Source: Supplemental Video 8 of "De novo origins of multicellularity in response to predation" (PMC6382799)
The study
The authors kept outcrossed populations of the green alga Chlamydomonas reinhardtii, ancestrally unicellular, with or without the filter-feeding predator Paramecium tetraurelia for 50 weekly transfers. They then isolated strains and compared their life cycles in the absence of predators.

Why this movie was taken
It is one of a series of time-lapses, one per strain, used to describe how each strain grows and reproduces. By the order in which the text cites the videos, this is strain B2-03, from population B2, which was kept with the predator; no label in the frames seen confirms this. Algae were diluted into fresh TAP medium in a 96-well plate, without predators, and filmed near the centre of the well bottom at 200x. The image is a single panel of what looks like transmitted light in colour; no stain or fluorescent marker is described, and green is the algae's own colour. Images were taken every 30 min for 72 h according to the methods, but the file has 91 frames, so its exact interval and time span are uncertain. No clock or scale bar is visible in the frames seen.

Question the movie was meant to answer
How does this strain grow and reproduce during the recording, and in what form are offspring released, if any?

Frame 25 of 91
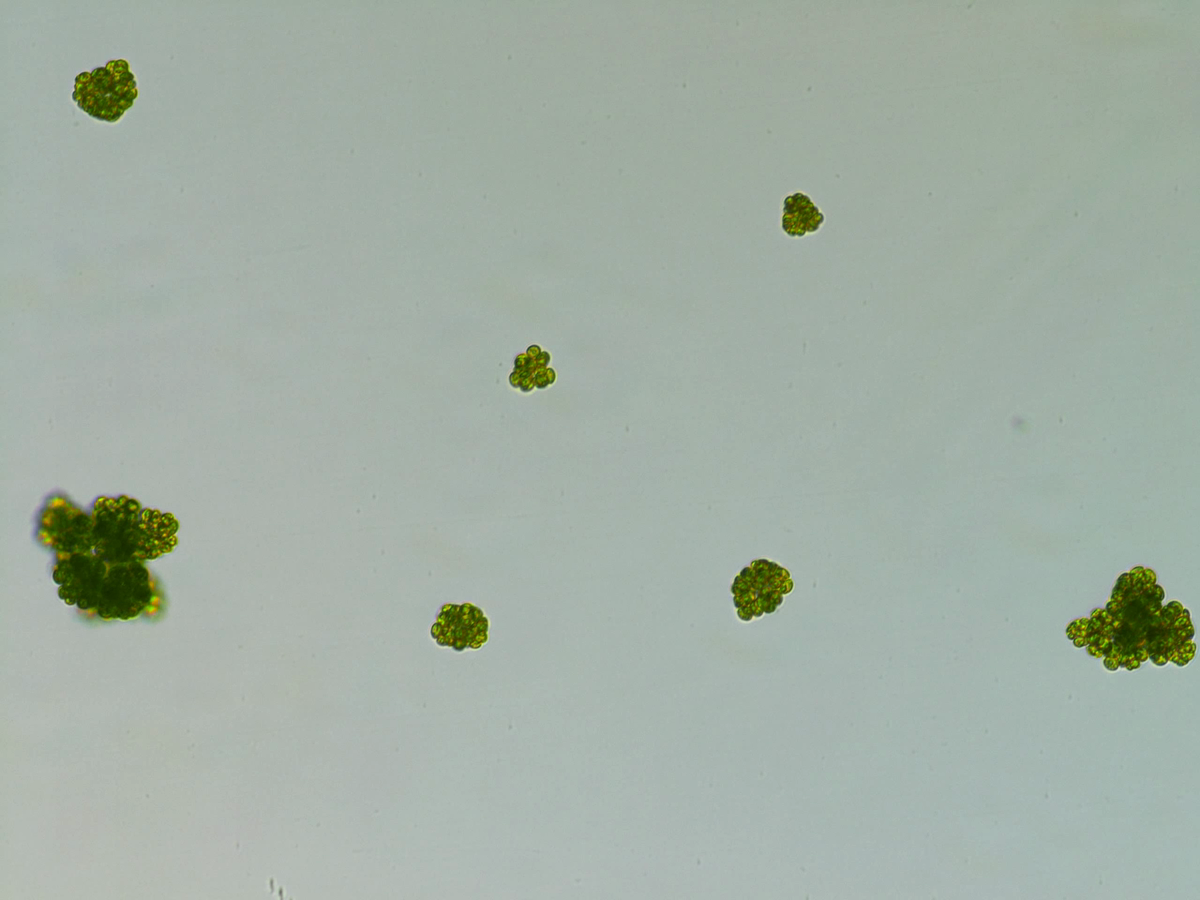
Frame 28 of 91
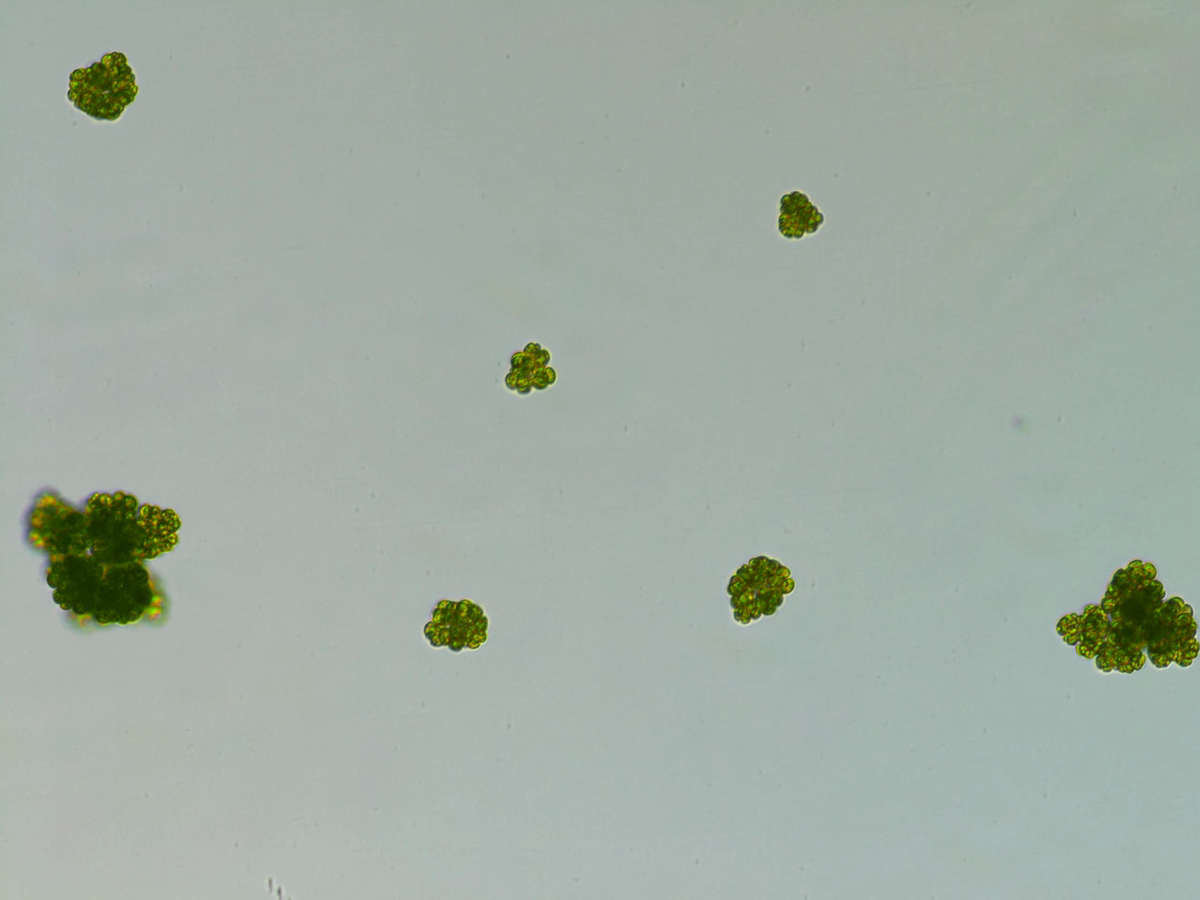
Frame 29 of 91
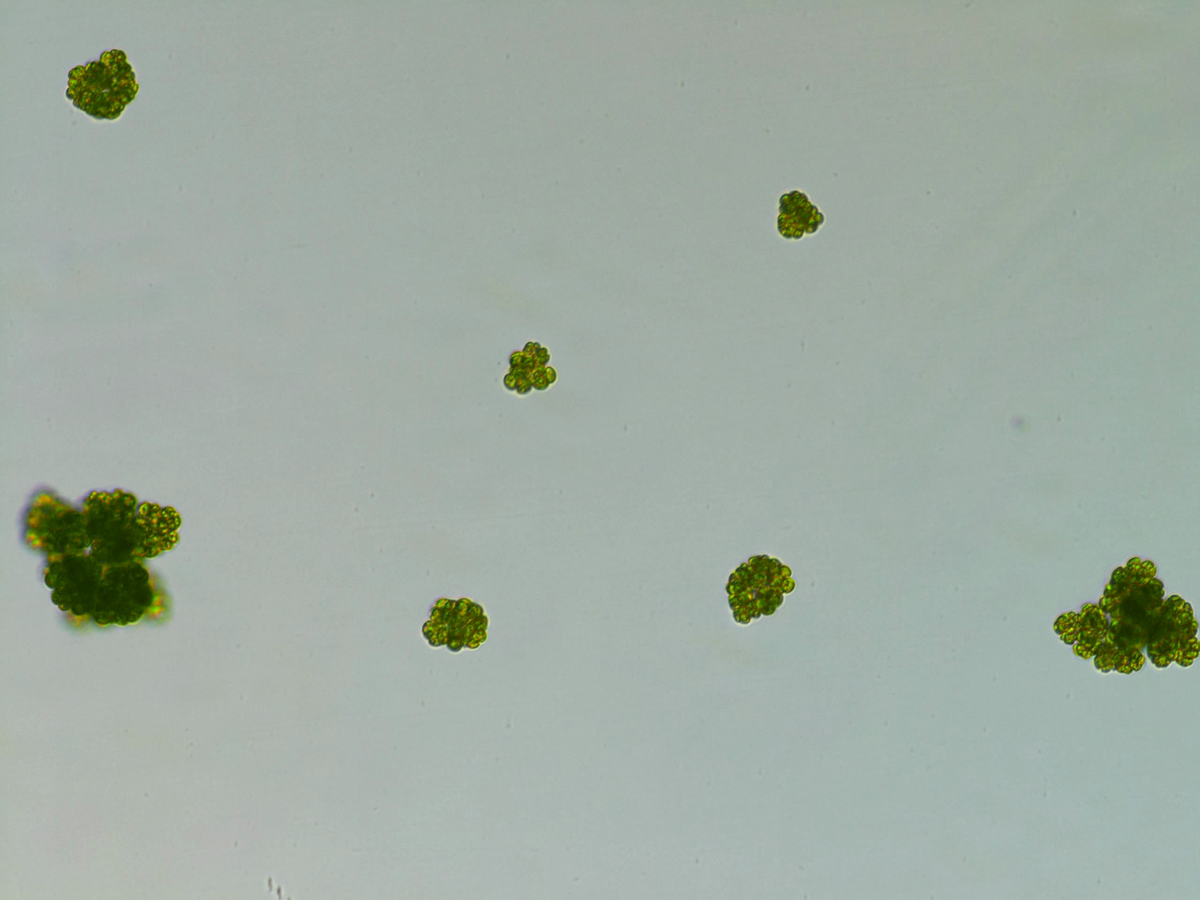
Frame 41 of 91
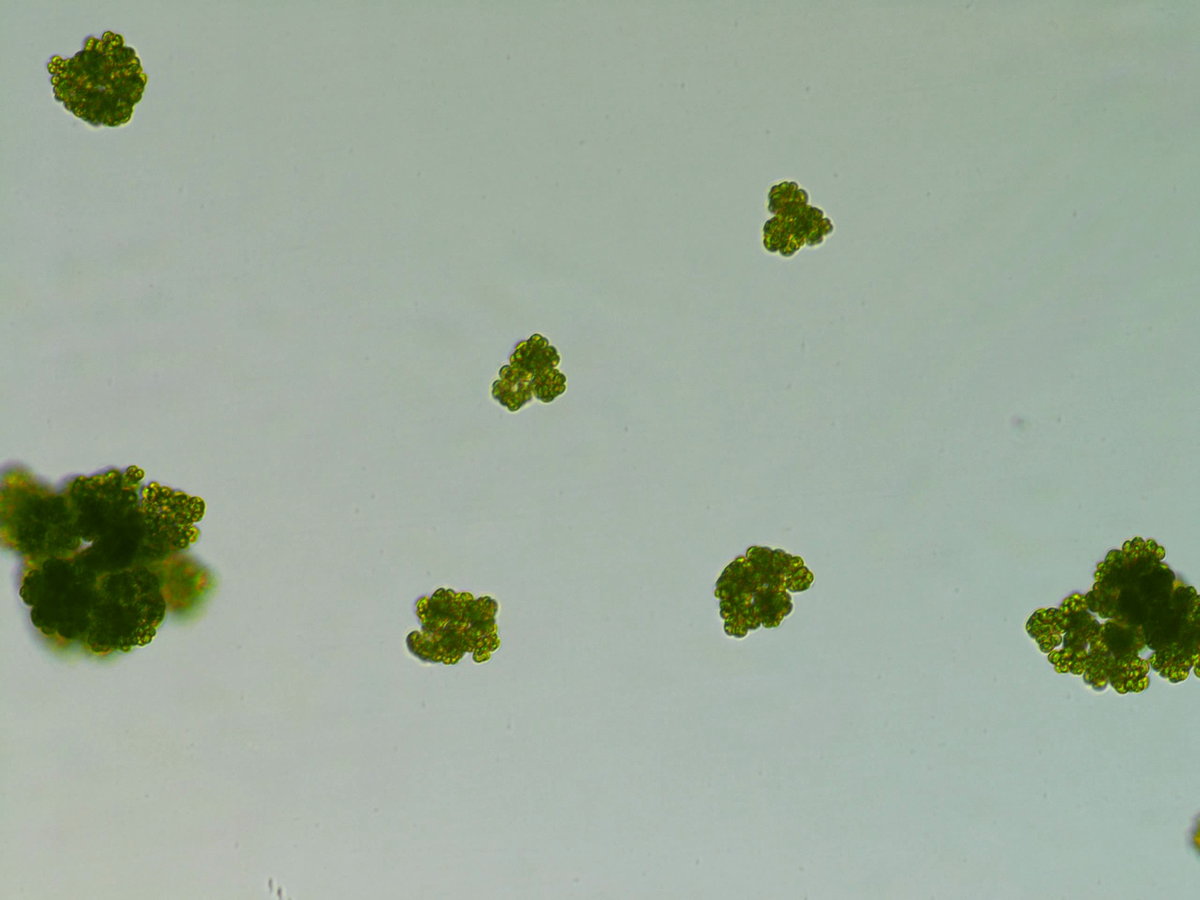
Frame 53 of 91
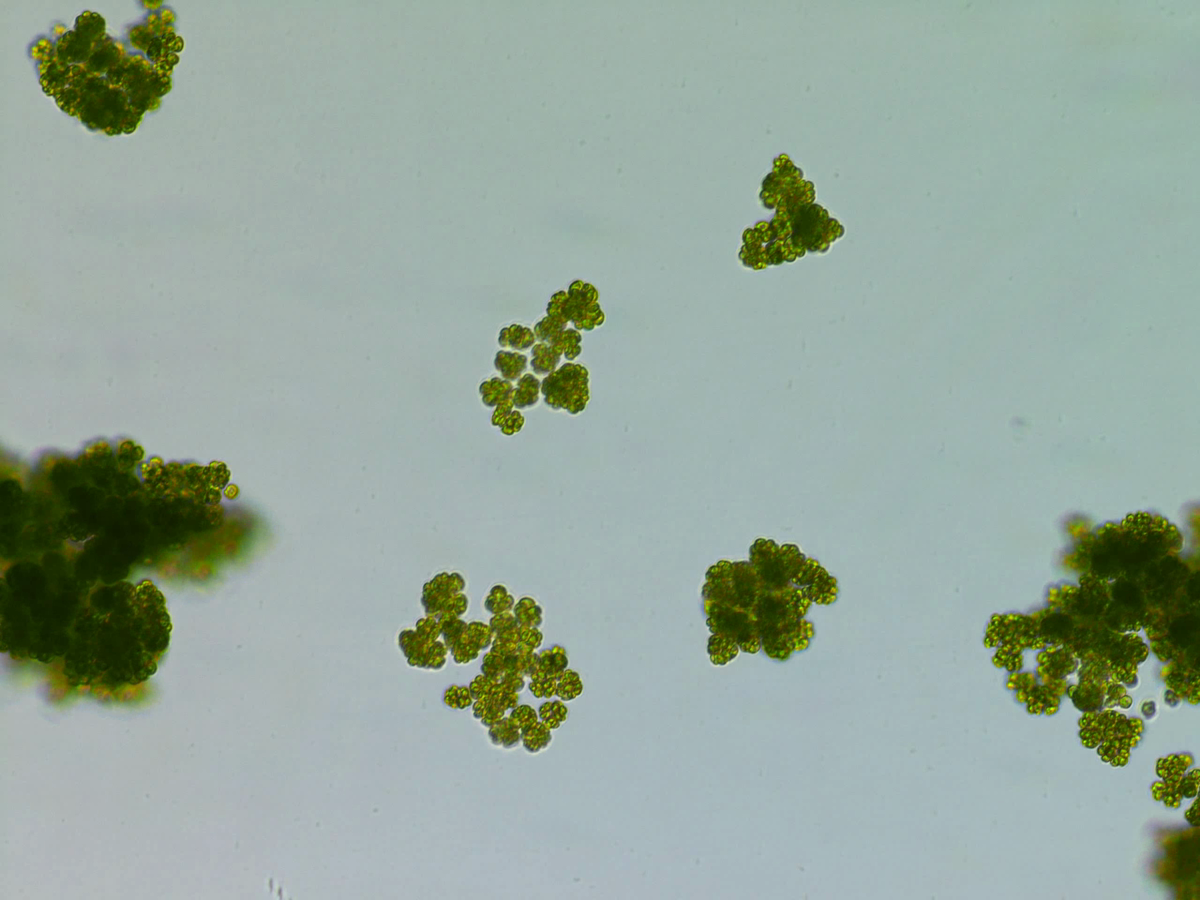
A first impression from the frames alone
Abrupt opening frees intact packets, suggesting nested enclosures. Seen: a compact lobed group with a curved flap at 41-42 spreads within a few frames into about a dozen separate but tight packets lying nearly flat. The footprint jumps much faster than growth before or after, while each packet stays bound. Inference: an outer wall or matrix layer yields under load while younger inner layers hold, so the propagule would be set by the last retained wall generation.

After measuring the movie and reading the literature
Algal clump suddenly unfolds into cell packets
Two of seven clumps of an evolved Chlamydomonas strain suddenly unfolded over about four frames into tight cell packets that stayed touching; this is mostly rearrangement of existing cells, and whether an outer wall ruptured could not be seen.

What cannot be said comes first. The movie has no wall stain, so whether an outer layer yields while inner ones hold is untested. Contrast stretching showed neither an envelope before opening nor a ghost after, but it also failed to show a certain shed wall in the strains of Videos 1 and 5, so this absence means little. The idea of failure under load gets no support from size: the two clusters that opened did so near 6100 and 5200 pixels, while others grew well past that without a step.

The opening itself is real. The lower-left cluster grows about 5% per frame, then rises 17%, 39%, 12% and 11% in four successive frames, and returns to its old rate. A second segmentation agrees. Two of seven clusters in this movie do this, three frames apart; five do not, although three of the seven could be followed only to frames 26-48. Dust stays fixed and other clusters do not jump, so it is not an imaging artefact.

Most of the jump is rearrangement. The cluster becomes thinner to light while area doubles; integrated absorption rises only about 0.1 log units above its trend, against 0.53 for area. A stack unfolds onto the well floor in stages, starting after frame 43 and preceded by slow lifting of the left flap. About eight to ten packets are visible by eye; automatic counting failed. They stay cohesive and stay in contact, so they are not freed.

In the second cluster, one founder cell's descendants can be followed by eye as a single packet from frame 12 to 64 while sister lobes open at 42 and 47. In that one case parting follows lineage boundaries. This fits older connections failing before younger ones, but simple unfolding of packets joined at a few points fits nearly as well.

The event did not repeat in sister strains by the same measure: none of two clusters in Video 7, none of five in Video 9 apart from a merger. One Video 9 cluster shows a small parting step.

The source paper already gives the main biology: B2-03 clusters embedded in maternal wall, multicellular propagules grouped near 4, 8 and 16 cells, pieces slow to separate. Related work describes outer-wall hatching and a 16-cell burst size. What is left is a small kinetic detail, the sudden staged unfolding of some clusters, which I did not find described.

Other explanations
(a) Mechanical unfolding or toppling of packets joined at a few points, with no enclosing layer: about 0.33. For: staged hinge-like movement, packets remain attached, outline scalloped before opening, only 2 of 7 clusters do it. Against: the paper reports maternal walls around clusters. It can coexist with the best account. (b) Swelling or dissolving of one continuous matrix: about 0.1. For: gaps appear, and the authors say secreted matrix also occurs in evolved isolates. Against: jumps rather than uniform spreading; packets stay tight. (c) Splice, drift, exposure: under 0.01; dust fixed, segmentations agree, the second cluster opens about 3 frames later. (d) Plate disturbance: under 0.03; other clusters do not jump at 44-45.

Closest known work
Nearest opened: PMC6382799 itself: same strain and movie, maternal-wall clusters releasing multicellular propagules. Left as new: only the abrupt, staged unfolding in 2 of 7 clusters. PMC5790280 (passages opened): predation-evolved clusters incl. B2 within a parental wall, burst size 16 cells; releases motile unicells, not packets. PMC6912462 (passages opened): palmelloids of 4-16 cells whose outer wall is hatched; single cells released, no nesting. PMC13525550 (passages opened): field-strain palmelloids dispersing at daybreak. PMC11638089 (search listing only): metalloproteinases needed for hatching. PMC6124120 (search listing only): genetics of evolved multicellular Chlamydomonas.

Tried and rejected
Growth burst as main cause: rejected, though integrated density rises about 0.1 (log) above trend in both openings. Splice, drift, plate jolt: rejected. Visible envelope or ghost wall: not found, and no positive control could be obtained, so no conclusion. Size or load threshold: not supported. Automatic packet count: unstable. My first border test in a check failed because mask closing eroded the image edge; a check corrects it and replaces those counts. My earlier 'weak third event' (upper-right, frame 62, one-frame step 0.115) does not pass the four-frame measure, and the Video 9 step at 63 does not either. Video 9 excess at 73-77 ends in a merger.

